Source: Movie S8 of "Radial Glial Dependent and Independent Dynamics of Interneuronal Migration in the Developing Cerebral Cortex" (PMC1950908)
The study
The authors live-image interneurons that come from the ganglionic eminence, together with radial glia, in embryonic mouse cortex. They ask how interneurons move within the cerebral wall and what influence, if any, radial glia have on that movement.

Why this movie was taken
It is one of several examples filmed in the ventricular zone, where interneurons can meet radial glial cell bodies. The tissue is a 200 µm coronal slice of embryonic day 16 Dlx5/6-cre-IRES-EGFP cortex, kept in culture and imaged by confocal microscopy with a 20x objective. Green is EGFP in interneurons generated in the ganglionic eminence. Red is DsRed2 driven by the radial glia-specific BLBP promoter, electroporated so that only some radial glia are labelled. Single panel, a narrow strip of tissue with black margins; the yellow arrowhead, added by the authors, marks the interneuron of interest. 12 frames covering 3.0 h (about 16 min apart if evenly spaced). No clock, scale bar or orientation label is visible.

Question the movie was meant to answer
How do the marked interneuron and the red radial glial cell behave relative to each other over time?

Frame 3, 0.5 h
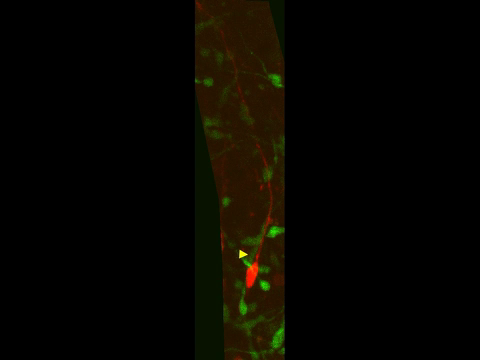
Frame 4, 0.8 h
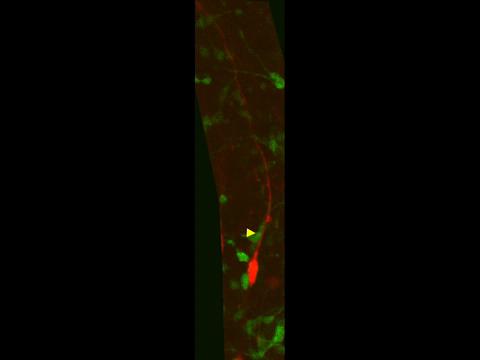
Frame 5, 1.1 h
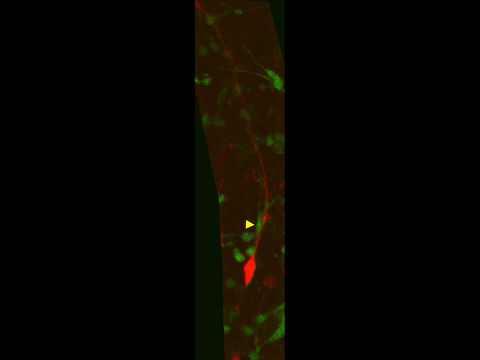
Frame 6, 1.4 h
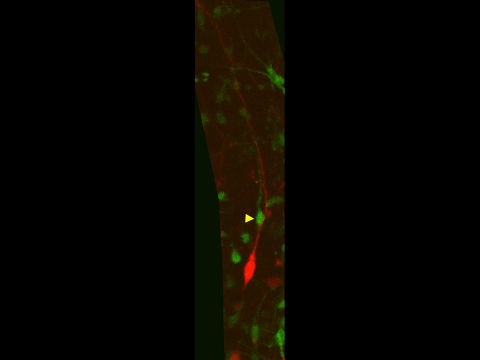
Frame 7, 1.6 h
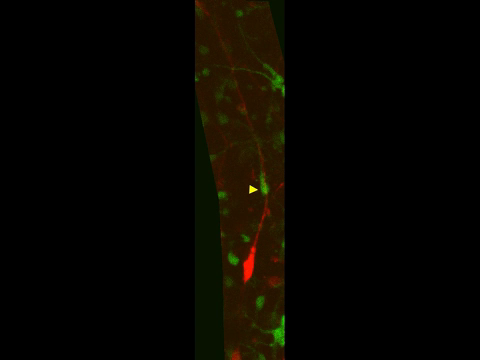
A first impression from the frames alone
The arrowed track may hand over from a faint leading interneuron to a brighter, faster follower. Frames: the arrowed cell is faint through 1.1 h, then becomes a plump, bright soma at 1.4 h. Over the same interval, a bright rounded interneuron at the fibre base disappears. That follower had moved from beside the glial soma (0.8 h) to the fibre base (1.1 h), about one starting soma length. If it became the arrowed cell at 1.4 h, it made several successive steps of about one soma length, then slowed sharply after 1.6 h. The original faint cell could be part of the 'long leading process' ahead at 1.4 h. Inference: brightness and step size both favour a handover, although one cell coming into focus would also brighten. If true, the apparent extension-jump-pause cycle partly mixes two cells, and two interneurons followed the same fibre.

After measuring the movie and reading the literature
Arrow may switch from one neuron to another
In one movie said to show a single young neuron climbing a glial fibre, the arrow may mark two neurons in turn, because a bright neuron following behind vanishes just as the dim arrowed one turns bright, but the film is too sparse to prove it.

The deciding test, original z-stacks or frames between 1.1 and 1.4 h, is not available. What follows concerns 1 interval of 1 movie.

The movie is captioned as one interneuron attaching to a radial glial cell and climbing its fibre. For the first 1.1 h the arrow follows a dim spindle (83-117). A brighter cell comes up behind it: below the glial soma in frames 2-3, beside it in frame 4, at the fibre base in frame 5. In frame 6 the base is empty and the arrow marks a plump, bright soma (160). The first reader's observation is confirmed.

Whether the arrow changed cells is harder. Three simple tests do not decide it. The follower dims in frame 5 until its summed signal equals the spindle's. Motion predicts the frame-6 position equally well from either cell. Brightening of this size occurred in 15 of 168 intervals in four other movies. A pause followed by a jump does not need two cells either: in S9 one continuous neuron moves 46 px in one interval.

The anatomy leans towards two cells. In frame 5 the spindle is joined more strongly to a right-curving branch (41-46, background 20) than to a straight process (25-31). In frame 6 the bright cell is joined to the straight process (37-44), and a thick piece lies detached on the right (28-29). This swap survives four smoothing widths. The same check limits it: two of three known different-cell pairs score 34-44, as high as the supposed links, and the straight process cannot be traced back to the follower. That the dim leader turned off right and the follower took over is therefore an inference. Its strength is that one event accounts for the lost follower, the brightening, the changed branch and an even run of 27, 30, 35 and 31 px steps. I put it at about 65%, lowered from 80%.

The main rival, about 30%, is one cell with a forked leading process that keeps the straight branch while the follower leaves focus. Forks, bursts and pauses are ordinary in interneurons.

No handover was evident in sampled frames of five other movies. The source passages read and the figures viewed (1-3, 8, S1) do not report a second cell in S8. Nearest is its own Movie S4, with two interneurons on one strand in opposite directions. What would be new is one possible same-direction pair with different exits. On either reading a bright neuron ascends along the fibre from frame 6 on; what becomes uncertain is whether it is the cell that first met the glial soma.

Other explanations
1. One cell with a forked leading process, the follower leaving focus or passing behind (about 30%). For: shortest step (7 px); forking is known in interneurons (PMC7642122); brightening of this size is ordinary, 15 of 168 intervals elsewhere; a single S9 cell jumps 46 px after a pause; row 212 of frame 5 is continuous from the spindle to both processes. Against: the follower must vanish in the same interval; the right branch is the better connected one in frame 5, yet the cell would keep the other; the right-hand piece is thick (5.5-6.9 px wide).
2. Focus or display change alone, with no second cell involved (about 5%). Two similarly placed neighbours do not brighten together: (257,239) 148 to 140 and (236,247) 88 to 98 from frame 5 to 6. It does not explain the lost follower.
3. Drift or a spliced frame: rejected.

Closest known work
Nearest: PMC1950908 (source, passages opened): Movie S4 has two interneurons on one glial strand, in opposite directions and separately marked. Left as new: a possible same-direction pair with different exits, in 1 movie, and the possible composite track.
PMC7642122 (passages opened): interneuron branching and nucleokinesis; control maximum speed 132 um/h, mean 54.6, pauses about 31 min. Same: bursts, pauses and forks. Differs: no shared fibre.
PMC5847171 (passages opened): saltatory two-stroke migration. Same rhythm; no fibre sharing.
PMC2858025 (passages opened): manual tracking errors. Differs: centroid noise and cell choice, not identity switches.
PMC13106940 (search abstract only): names identity switching as a tracking failure.

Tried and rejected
Brightness step as an identity test: not specific, 15 of 168 intervals in S3, S9, S10, S11 reach 1.35-fold. Constant-velocity linking: a tie. Process-link test: swap robust to smoothing but different-cell controls overlap it. Tracing the straight process to the follower: failed. Automatic linker: too crude for a firm vanishing rate (4 of 27 unmatched, including a real continuation). Arrowhead steps: large ones occur in S9 for one continuous cell. The earlier statement that the follower owns the straight process is withdrawn as a measurement. S8 has no scale bar, so no speed in micrometres is claimed. A folder other13, listed in a check but not opened by this session, is not used.

